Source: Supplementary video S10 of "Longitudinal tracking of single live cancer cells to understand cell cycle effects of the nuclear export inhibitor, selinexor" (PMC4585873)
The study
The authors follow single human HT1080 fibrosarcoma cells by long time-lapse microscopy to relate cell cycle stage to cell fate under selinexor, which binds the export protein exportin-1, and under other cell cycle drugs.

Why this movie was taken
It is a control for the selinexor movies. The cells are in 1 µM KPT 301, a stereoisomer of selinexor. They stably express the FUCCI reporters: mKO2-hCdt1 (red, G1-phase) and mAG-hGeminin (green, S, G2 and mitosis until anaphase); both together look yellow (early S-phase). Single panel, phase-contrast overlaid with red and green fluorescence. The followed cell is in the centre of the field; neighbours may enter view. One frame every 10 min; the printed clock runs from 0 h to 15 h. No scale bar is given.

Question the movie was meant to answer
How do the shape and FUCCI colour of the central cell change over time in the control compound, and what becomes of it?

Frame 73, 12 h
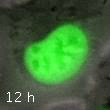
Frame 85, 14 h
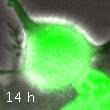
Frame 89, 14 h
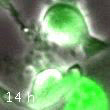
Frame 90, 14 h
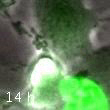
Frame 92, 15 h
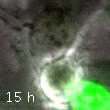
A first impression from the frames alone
The nuclear notch starts to sharpen about an hour before envelope opening. Seen: the shallow indentation at 12 h is sharper at about 12 h 30 min, deeper at 13 h and a cleft at about 13 h 20 min, while the envelope still holds geminin. Deepening thus appears to start earlier than the last half hour stressed in the notes. Known: dynein and centrosomal microtubules invaginate the envelope in prophase. Inference: pulling begins in late G2, or the lamina softens progressively, so the notch could act as a label-free early sign of mitotic entry.

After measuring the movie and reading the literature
Nuclear dent deepens shortly before cell division
In one of two cells that could be measured up to division, the nuclear dent deepened clearly in the last 40 minutes before the nucleus opened; a smaller change an hour before was no bigger than dents that came and went hours earlier in the other cell.

Does the dent in this nucleus start to sharpen an hour before the envelope opens? Two cells could be measured up to mitosis, S10 and the untreated cell in S1. A clear deepening before opening was found in one of the two, and it belongs to the last 40 minutes. The test of the one-hour start came out against it. Tests of cause, which need markers for centrosomes, dynein, lamina or Cdk1 activity, and of tilt, which need z-stacks, cannot be run here.

In S10, geminin first leaks out at frame 83. Dent depth below the convex hull was 2.1 +/- 0.4 px in frames 40-74 and still baseline at frame 73. It rose to 3.5 and 4.2 px at frames 76-77, fell to 2.9 at frame 78, then climbed to 7.0 px at frame 82. Three outline levels agree. The bump at frames 76-77 lies outside this cell's preceding range, which speaks for a real early event. But it coincides with a 6% loss of projected area and a brightness jump, and it relaxes.

I then asked how often such bumps occur away from mitosis. The S10 bump is 1.0 px above its local baseline. S1 has bumps of 1.2 and 1.0 px about 4 h and 2.5-2.8 h before opening, and Cdk1-inhibited S5, which does not divide, has one of 1.15 px. The late S10 rise, up to 3.3 px, is matched by none of 26 windows in S1 and 273 in S5. So the early bump is ordinary in size, and only the late rise stands out.

Even the late rise is not general: S1 keeps a dent of about 3-5 px with no deepening before opening. Nor is depth specific, since the S10 nucleus was notched as deeply in G1 and early S. A lobed nucleus in S5 persists for hours without division. As an early sign of mitosis the notch therefore fails here.

The best reading is an ordinary fluctuation followed by prophase deepening. The nearest paper I opened, PMC10338514, reports transient inward deformations in late G2 and early prophase, then lasting invaginations up to breakdown in HeLa cells. It attributes the early ones mainly to chromatin condensation and the late ones partly to centrosomes and microtubules. A genuine late-G2 excursion is thus still possible, but nothing new is established here. The mechanism is untested.

The source paper's five main figures and Supplementary Fig. S1 show no nuclear shape measurement, and neither the searched text nor the supplement describes one.

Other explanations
1. Real late-G2 inward excursion that is reversible and precedes prophase deepening (about 25%). FOR: order matches PMC10338514 (transient, then lasting); the bump is outside this cell's own frames 40-74. AGAINST: equal bumps in S1 about 4 h and 2.5-2.8 h before opening and once in non-dividing S5; area and brightness step at the same frame.
2. Dynein/centrosome pulling that begins an hour before opening (about 7%, would be a cause within rival 1). FOR: dynein is recruited to nuclear pores in G2 (PMC2850381 abstract); the notch faces the dark perinuclear zone. AGAINST: no marker; transient events in PMC10338514 lay far from centrosomes and microtubule bundles; S1 shows no deepening.
3. Progressive lamina softening from an hour before (about 3%). AGAINST: relaxation at frame 78. Otherwise untestable.
4. The late rise too is only projection: a rounding, thickening nucleus seen at a different tilt (about 10%). FOR: area falls in the same frames; no z-stack; G1 notches were as deep. AGAINST: the cleft is plain by eye with sharp outlines.
5. Segmentation or saturation artefact for the late rise (under 5%). AGAINST: three thresholds and the raw green channel agree.
6. Label-free early sign of mitosis (under 3%). AGAINST: absent in S1, equal depth in this cell's G1/S, standing lobe in S5 for hours without mitosis, and the outline relies on a fluorescent label.

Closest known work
PMC10338514 (opened; Introini et al. 2023). SAME: inward nuclear deformations increase in late G2 and early prophase, first transient, then lasting invaginations culminating in envelope breakdown, with nuclear area slightly falling at prophase. DIFFERS: HeLa, emerin marker, fast imaging, perturbations; early events attributed mainly to chromatin condensation, late ones partly to centrosomes and microtubules. LEFT AS NEW HERE: nothing established; only that one HT1080 nucleus deepens a standing notch.
PMC10978034 (opened; review). SAME: centrosomes tethered by dynein/LINC create invaginations that aid breakdown, and condensing chromatin causes inward fluctuations. DIFFERS: no measurement of its own.
PMC2850381 (abstract only): dynein recruited to nuclear pores in G2 by BICD2; no notch time course in the abstract.
PMC8014196, PMC10791920 (abstracts only): nucleus-cytoskeleton crosstalk at mitotic entry.

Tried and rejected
My first reading, that frames 76-77 were probably a late-G2 event, was dropped after the excursion test. Otsu pixel masks: too coarse for depth. Minimum curvature: unstable when the nucleus was dim. S1 frame 83 (19.7 px): failed outline, discarded. S5 spikes up to 6.3 px: isolated failed-looking outlines, absent with the three-level median used in a check. S8, S9 (small notches that come and go in a Taxol-treated cell) and S2 do not test the timing. S5 prints 33 h over 403 frames, about 5 min per frame although its legend implies 10, so its two-frame windows are shorter in time than those of S10 and S1; it is therefore a weaker comparison than S1.

